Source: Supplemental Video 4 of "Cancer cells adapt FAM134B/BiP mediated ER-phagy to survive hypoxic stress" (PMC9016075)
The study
The authors grow MCF-7 human breast cancer cells with or without hypoxic stress, given either chemically with cobalt chloride (500 µM CoCl2) or as 1% oxygen, and ask how the endoplasmic reticulum (ER) and autophagy respond.

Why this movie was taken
It appears to belong to the live imaging of autophagy. For that imaging, cells were transiently transfected with GFP-WIPI-1 (green, used as an autophagosome marker) and mCherry-ER-3 (an ER marker), then filmed on a Leica SP8 confocal or THUNDER microscope. The frames supplied show a single panel with green signal only, presumably GFP-WIPI-1. The caption gives only the video number and the text does not cite this video, so the condition is unsure: it may be CoCl2-treated or an untreated control. The methods state one image every 20 min over 24 h, but this file has 33 frames and no printed clock, so its actual timing is unsure. No scale bar is given.

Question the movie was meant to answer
How is GFP-WIPI-1 distributed in the cell, and does its distribution or brightness change over time?

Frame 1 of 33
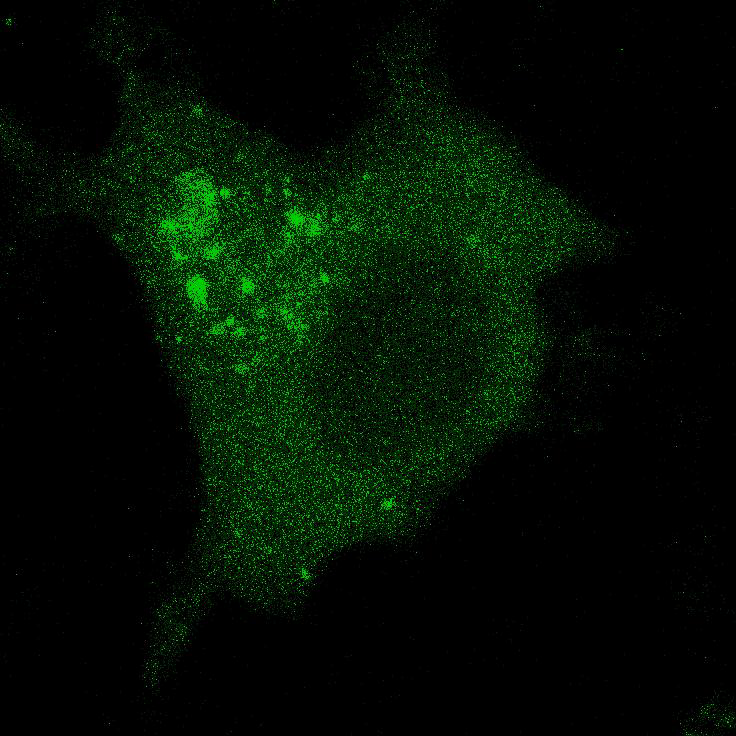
This MCF-7 cell already holds its presumed GFP-WIPI-1 in two pools: a diffuse pool through the cytoplasm and into the protrusions, and a concentrated pool on discrete structures. The dimmer oval is probably the nucleus, and most of the bright structures crowd to one side of it, with only a few puncta near the opposite cell edge.

In other work, WIPI-1 is a cytosolic protein that folds into a β-propeller and binds PI3P. When autophagy is induced, the VPS34 complex makes PI3P at ER-associated sites, WIPI proteins gather there, and the growing phagophore encloses cargo before fusing with lysosomes. WIPI-1 also binds PI3P on endosomes, so a punctum is not proof of an autophagosome.

The small spots fit sites of WIPI-1 recruitment. The larger, irregular patch and the compact blobs are probably clustered vesicles or enlarged endolysosomal compartments, though aggregated overexpressed protein is possible. Hypoxic stress can raise autophagy through HIF-1/BNIP3, AMPK–mTORC1 and ER-stress signalling, but the treatment here is unknown, and basal autophagy or transfection could also give puncta. One frame cannot separate faster formation from slower clearance; the movie can test whether these structures move, multiply or fade.

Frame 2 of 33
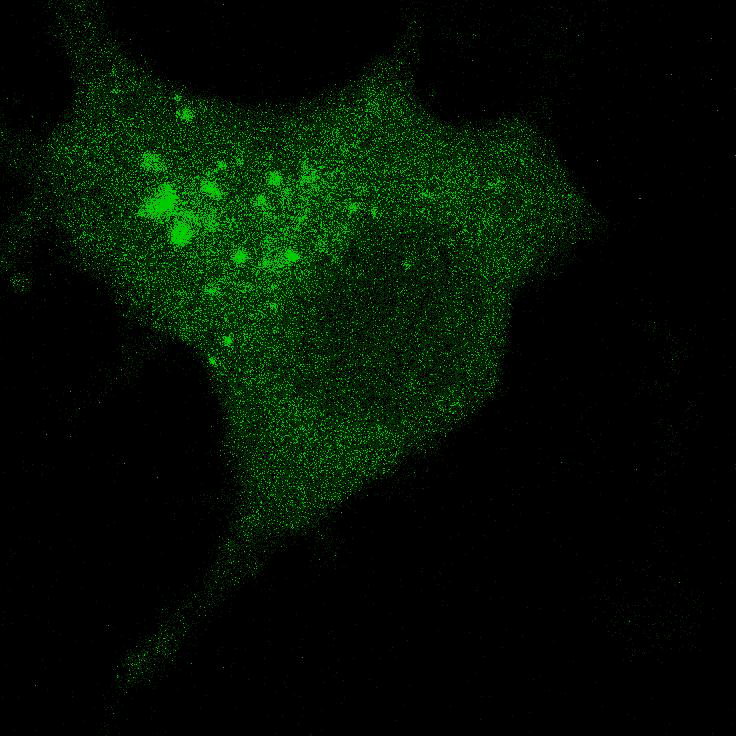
The cell is remodelling its shape while keeping its bright GFP-WIPI-1 compartments clustered on the same side of the nucleus. It has broadened on that side and drawn in the opposite margin, where the lower process is now longer and thinner. This probably reflects actin-driven spreading with actomyosin retraction, and the cytoplasm carries its vesicles along.

Within the cluster, the broad, loose patch is gone and compact, bright bodies lie in its place, with separate puncta around them. The two puncta near the far edge have disappeared, while two small ones now sit near the concave margin. In other work, WIPI-positive phagophore sites last only minutes, so small puncta could turn over completely between frames if the interval is 20 min; transport or focal shift could also explain this. The patch's change of form weakly favours regrouping vesicles over a rigid aggregate. The diffuse cytosolic pool remains substantial, so there is no clear sign of wholesale WIPI-1 recruitment to membranes.

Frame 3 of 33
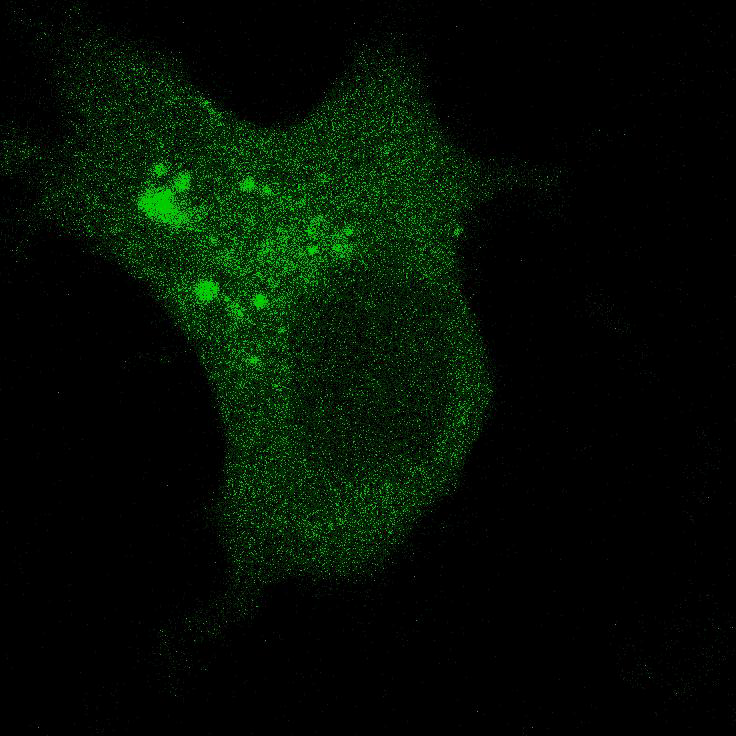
The cell is gathering its GFP-WIPI-1 compartments into fewer, larger bodies while it keeps reshaping. Two neighbouring bright bodies in the main cluster have given way to one larger, lobed mass with two satellites, and a rounded body now lies nearer the concave margin. Vesicles probably moved along microtubules and then docked or fused, as late endosomes and autolysosomes do in other cells. Tight packing below the resolution limit, or a focal shift, would look similar.

Small puncta are also rearranged, with a new group beside the nucleus, but individual ones cannot be matched between frames. Their total has not clearly risen, and the diffuse pool persists, so this looks like redistribution more than a burst of autophagosome formation.

The nucleus has shifted toward the lower end of the cell while the main cluster stayed nearly in place, so the two are not carried together. The shoulder beyond the nucleus has withdrawn, leaving a thin process, probably through actomyosin contraction.

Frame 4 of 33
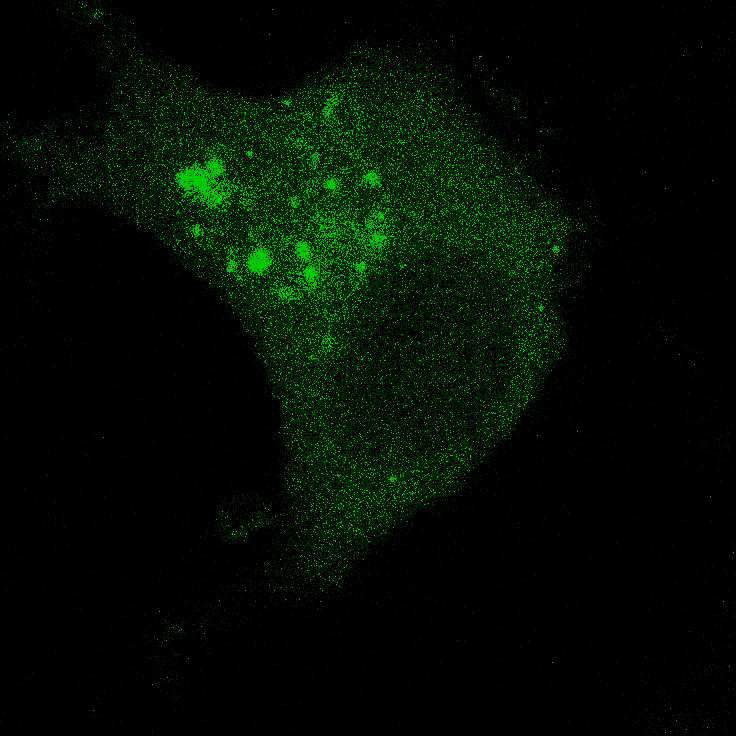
The cell is moving its body toward the nuclear side, and its GFP-WIPI-1 compartments are largely carried along. The margin beyond the nucleus has spread outward, taking up the thin process there. The concave margin has advanced behind it, and the lower end has tapered. Faint remnants of the lower process stay near their earlier position, which argues against simple stage drift. Probably actin-driven protrusion leads while actomyosin pulls in the rear.

The main cluster and the large rounded body travel the same way as the nucleus, so they do not look anchored to the substrate. The cluster's satellites now lie against it as lobes, consistent with docking or incomplete fusion.

More small puncta are visible between the cluster and the nucleus, with a few at the far margin. This could mean new PI3P-rich sites recruiting WIPI-1, but dispersal or vesicles entering the focal plane would look similar. The diffuse pool remains, so this modest rise needs later frames before it can be called autophagy induction.

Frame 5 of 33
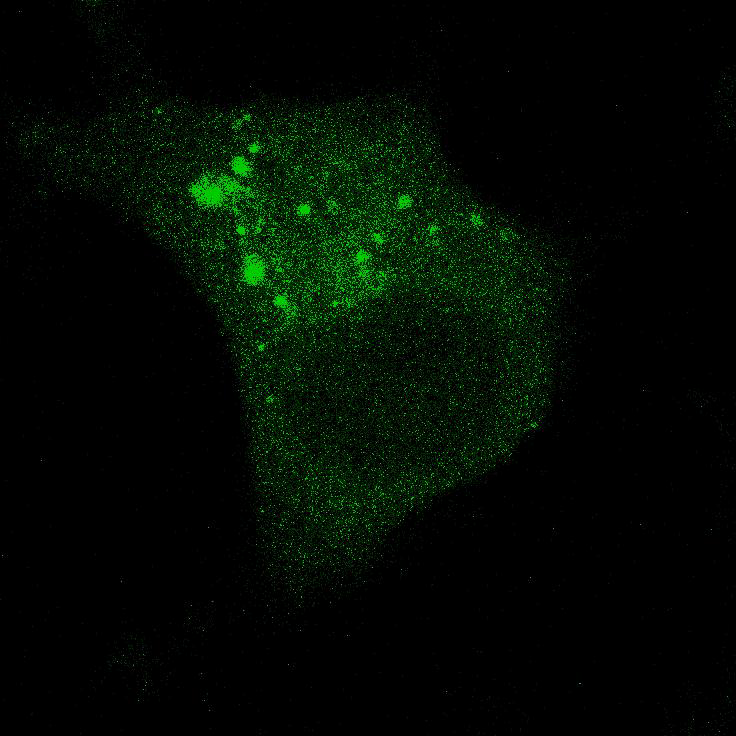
The cell reverses its last movement: it draws in the dome-shaped margin on the upper nuclear side, leaving a concave notch, while the margin behind the main cluster spreads outward again. The nucleus shifts back with it. The advance in the previous note was therefore a transient protrusion rather than directed migration, probably local actin-driven spreading alternating with actomyosin retraction.

The large GFP-WIPI-1 bodies do not follow the nucleus this time. The rounded body stays almost in place, and the main cluster moves slightly the other way, so the two are only loosely coupled. One of the cluster's lobes now appears to be a separate round body, which favours docked vesicles over complete fusion or a solid aggregate, although rotation or a focal shift could also open such a gap.

Small puncta are redistributed, with some beside the notch and along the opposite margin, but they have not clearly increased. The cytosolic pool, however, has been fading steadily and is now about a third dimmer than at frame 2. With no matching gain in puncta, WIPI-1 moving onto membranes is a poor explanation; bleaching, flattening or reporter loss fits better. This remains turnover or transport, without clear autophagy induction.

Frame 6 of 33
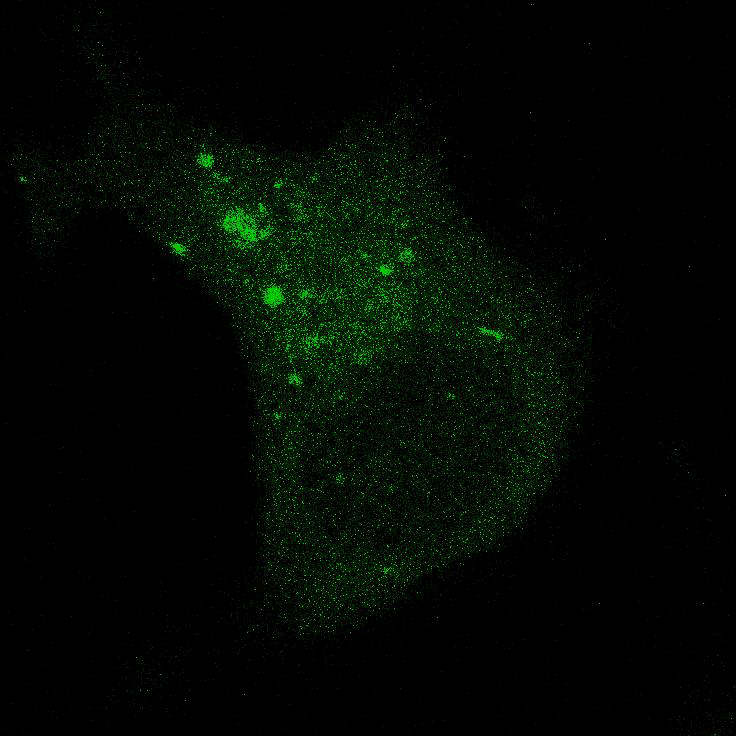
The cell shifts back toward its nuclear side while the margin above the cluster caves in between two pulled-out corners. The nucleus travels farther than the main cluster or the rounded body, so the organelles are again only loosely coupled. Actomyosin contraction between adhesive corners probably shapes that concavity. Faint neighbouring material also shifts slightly the same way, so stage drift may contribute to the shared movement, and perhaps to the earlier reversal.

The main GFP-WIPI-1 cluster now looks looser and multilobed, with dimmer gaps, which supports packed vesicles over a solid aggregate. A short rod-shaped structure lies near the nuclear edge. In other cells WIPI-1 helps endosomal transport carriers form and pinch off [PMC9108610], so this may be a tubule, although a vesicle moving during the scan would also look stretched.

The cytosolic pool drops by about a quarter in this single step, to about half its level at frame 2. The brightest puncta are also slightly fewer, so the rise suggested at frame 4 has not persisted. Because both pools dim together, bleaching, a focal change or a thinner cell in the optical section probably contributes, and turnover on membranes cannot be read from the puncta alone.

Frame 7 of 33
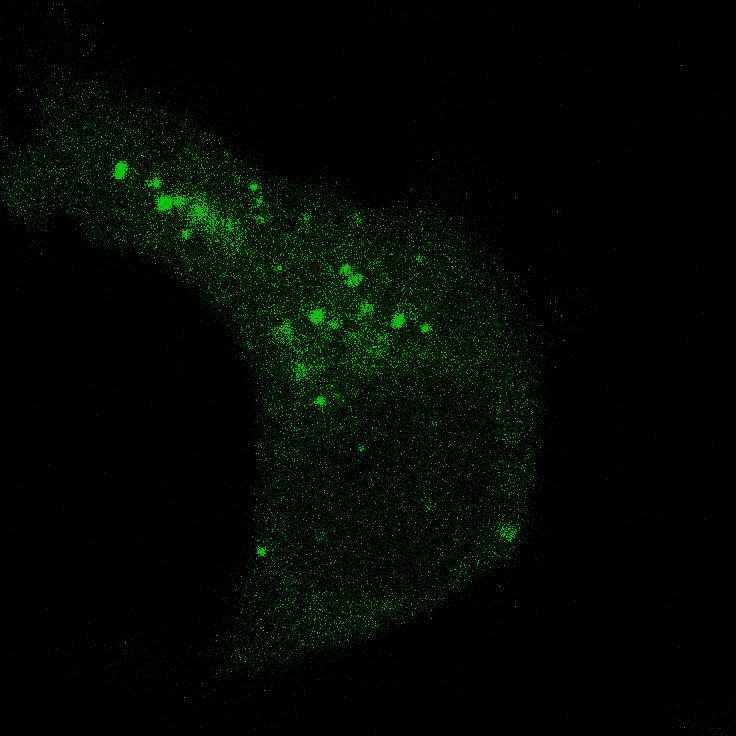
The cell is spreading its GFP-WIPI-1 compartments along its long axis as its body narrows into a crescent. The loose main cluster has given way to a chain of compact bodies and a diffuse patch reaching into the broadened upper arm. This strengthens the case for separable vesicles over one solid aggregate. Microtubule transport probably draws them out along the arm, helped by cytoplasm moving into it.

A second group of bright bodies now lies beside the nucleus, and small puncta sit at both side margins. Discrete bright structures are more numerous than in the last frame, but cluster break-up, vesicles entering the focal plane or new WIPI-1 recruitment could each contribute. The rod is gone from its earlier place, and its fate cannot be traced. The diffuse pool persists, so sustained autophagy induction is still unproven.

The upper corner that bounded the notch has withdrawn, along with the outer nuclear margin, while the lower tip extends. Probably adhesions there released under actomyosin tension, which fits the earlier reading of that notch.

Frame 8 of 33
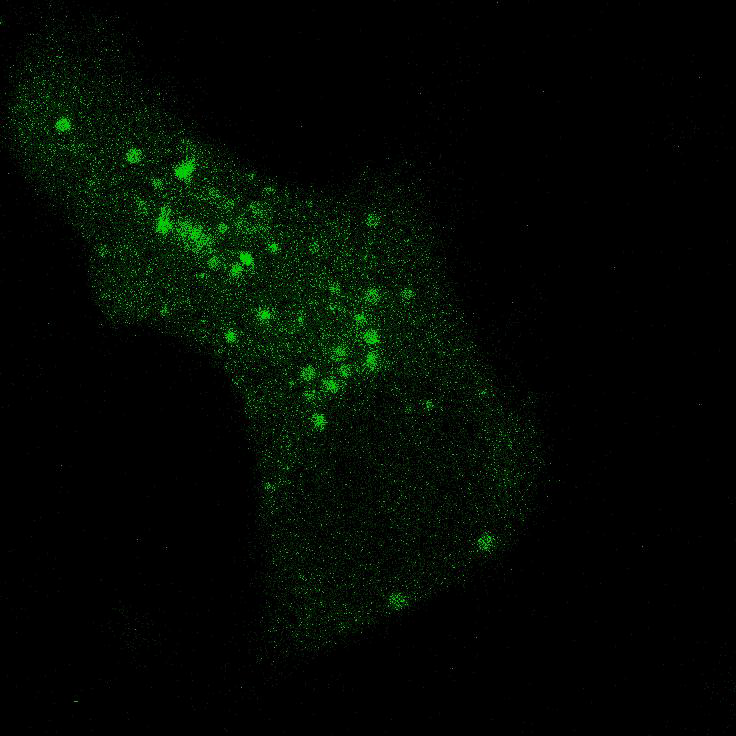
The cell now carries its GFP-WIPI-1 on more separate structures than in the last frame, the clearest rise so far. Many are of similar, modest size. They gather in two groups: one through the upper arm and one in an arc capping the nucleus, where fewer, scattered bodies lay before. Two more sit at the lower margin.

New PI3P-rich sites recruiting WIPI-1 would produce this, and so would slower loss of existing ones. However, the chain in the arm has also loosened into smaller bodies and a residual patch, so dispersal probably contributes, as could a focal shift in a cell changing thickness. The diffuse pool persists, so recruitment is at most partial. The rise at frame 4 did not last, so this one must persist to suggest induction.

The arm has widened into the concave space while the outer nuclear margin and lower tip have pulled in. The nucleus hardly moves, so cytoplasm is probably shifting into the arm, bringing vesicles with it.

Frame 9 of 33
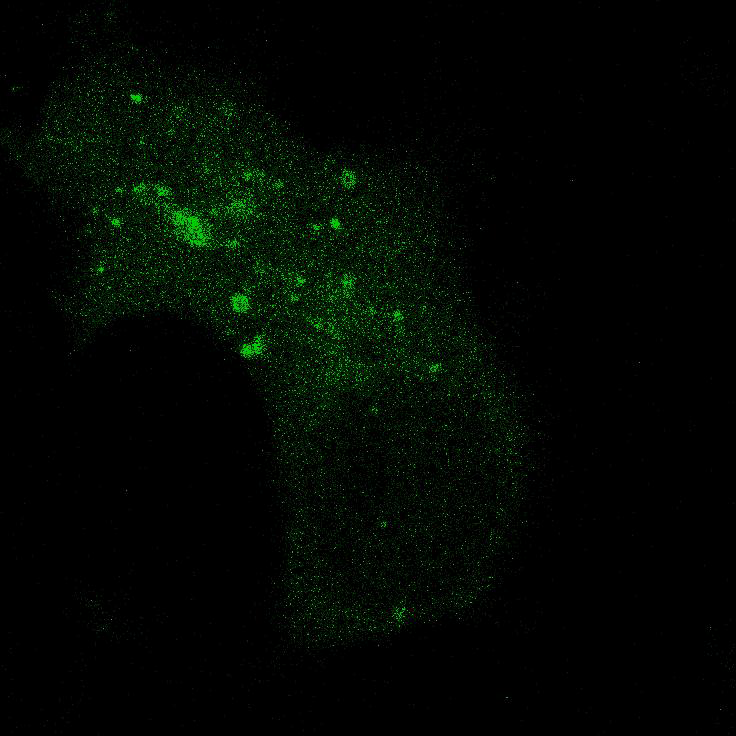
The cell has lost about a quarter of the separate, bright GFP-WIPI-1 bodies seen in the last frame, chiefly those around the nucleus, so that rise was transient and does not show sustained induction. The arc capping the nucleus has given way to a few faint puncta and a diffuse haze. WIPI-1 may have left those membranes as PI3P was turned over, or the vesicles may have moved, fused or dropped out of focus; the haze makes defocus plausible.

In the arm, the loosened bodies are replaced by one elongated patch with small puncta around it, probably vesicles regrouping. A rounded body and a doublet lie near the concave margin. One body near the opposite margin now looks ring-like, with its rim about twice as bright as its centre, as expected if WIPI-1 coats a vesicle's membrane around an unlabelled lumen. An enlarged endosome or an autophagosome could both look like this.

The arm's tip has pulled back, leaving faint material behind, while its upper flank has spread. Protrusion and retraction are probably still alternating.

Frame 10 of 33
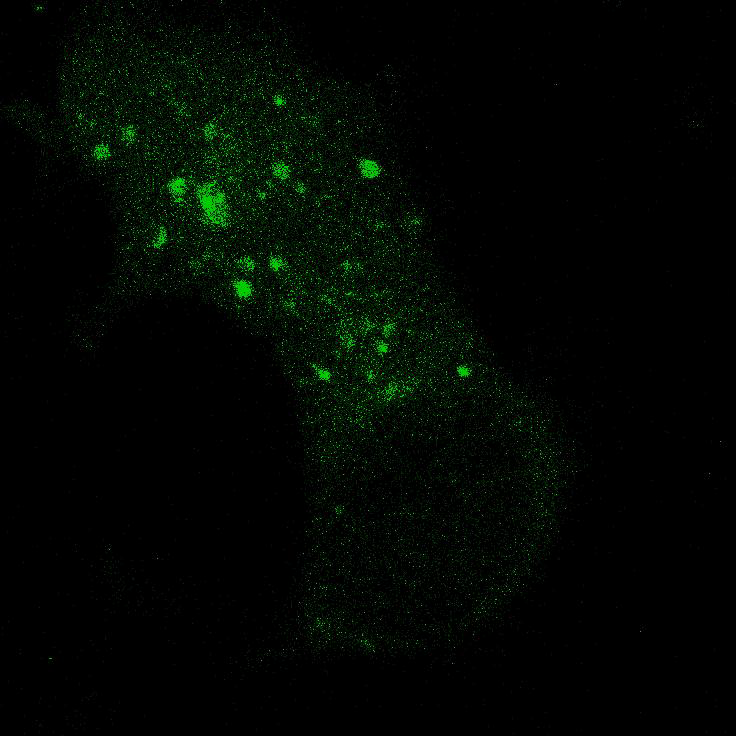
The cell now concentrates its GFP-WIPI-1 on brighter, rounder bodies, mostly in the upper arm, without clearly gaining more of them. The bodies' share of the signal rises by more than half while the cytosolic pool keeps dimming. Some vesicles have probably come back into focus, because bodies now look sharper where there was haze, though new recruitment to PI3P-rich membranes could also contribute. This fits fluctuation better than steady induction.

The elongated patch has become a shorter, mottled body with a separate round one beside it, consistent with packed vesicles parting or regrouping. The ring-like body near the opposite margin is probably the one that now appears larger and filled. Its lumen may have filled with labelled internal membranes, but an optical section nearer the vesicle's cap would look the same. Near the concave margin, a body with a short tail could be a tubulating endosome or a vesicle moving during the scan.

The arm extends at its tip and pulls in its outer flank, while the nucleus shifts away from the concave side. The cell is probably still alternating protrusion and contraction.

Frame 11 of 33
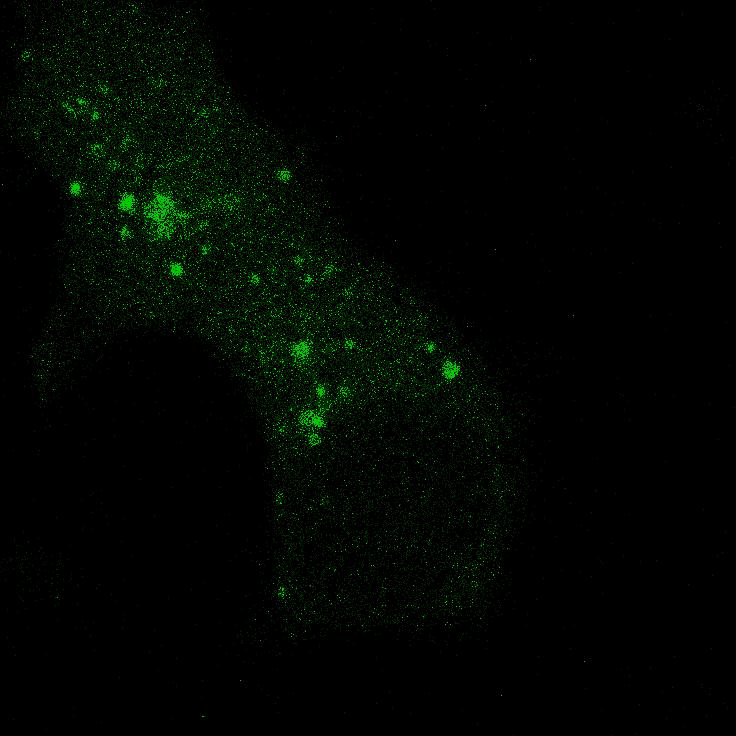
The cell swings its whole body toward the concave side, reversing the nuclear shift of the last frame. The nucleus, the concave margin and the main GFP-WIPI-1 cluster all move that way, and the arm's outer flank draws in strongly. Protrusion on the concave side and actomyosin retraction along the outer flank probably drive this. A faint patch beyond the outer flank stays in place while one in the concave space moves with the cell, so stage drift alone is unlikely, but a neighbouring cell may be moving too.

The cluster and its round neighbour keep their spacing, so they probably ride with the cytoplasm. The cluster has a looser, ragged outline, again favouring packed vesicles. The large filled body at the outer margin is probably the smaller, dimmer one now there, through WIPI-1 loss or a different optical section.

A compact group lies between the nucleus and concave margin, near where there were hazier puncta. Those vesicles may have gathered or come into focus, or recruited more WIPI-1. Very bright bodies are fewer, while the total number of bodies hardly changes, so this looks like redistribution, without a sustained rise.

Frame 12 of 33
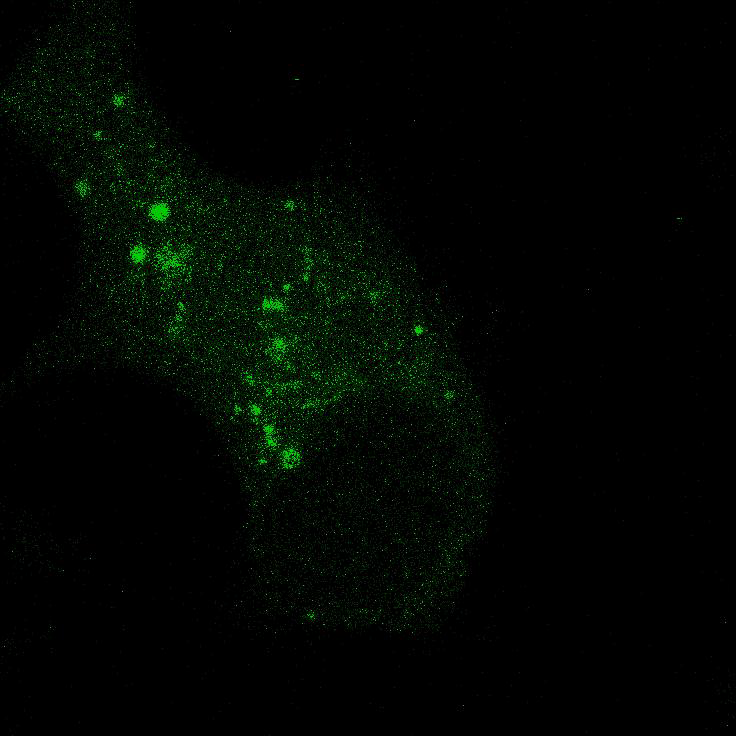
The cell keeps swinging toward its concave side and now pinches its upper arm: the outer flank caves into a new notch, while the concave margin advances and its side process spreads. Actomyosin contraction along that flank, with protrusion opposite, probably continues. The nucleus follows the swing, whereas the main GFP-WIPI-1 cluster moves mostly along the arm toward it, so the two remain loosely coupled.

The cluster and its round neighbour keep their spacing, but the cluster has faded to a diffuse patch while the neighbour stays bright. A uniform loss of signal is therefore unlikely; WIPI-1 release, dispersal of vesicles or a local focal shift fits better. A compact bright body above them has no clear source.

The group beside the nucleus has become a string of puncta ending in a larger, mottled, partly ring-like body. Vesicles may be gathering along perinuclear microtubules, or new PI3P-rich sites recruiting WIPI-1. The rise there is local, and the diffuse pool persists, so general autophagy induction remains unproven.

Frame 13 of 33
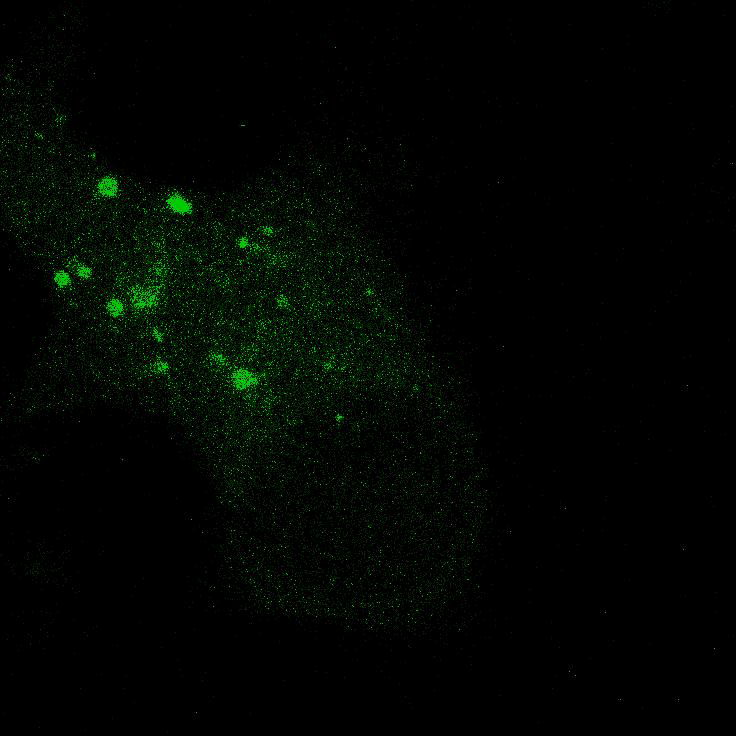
The cell continues to swing its arm toward the concave side and now carries its GFP-WIPI-1 on fewer small puncta and more large, rounded bodies. The string beside the nucleus has gone, and one large lobed body with a fainter companion lies between the nucleus and the main cluster. The string's members may have moved along microtubules and docked or fused there. Loss of WIPI-1 from the puncta as PI3P turned over, or a focal shift, could also explain this.

In the arm, the loose cluster and its round neighbour keep their spacing and move together with the advancing concave margin, again as if carried by the cytoplasm. Two bright bodies now lie along the notched flank without travelling with that pair, so some vesicles probably move independently. A doublet sits near the opposite margin. The nucleus hardly moves while the arm bends, so this is local reshaping rather than whole-cell displacement. The diffuse pool remains, which favours regrouping over a general rise in recruitment.

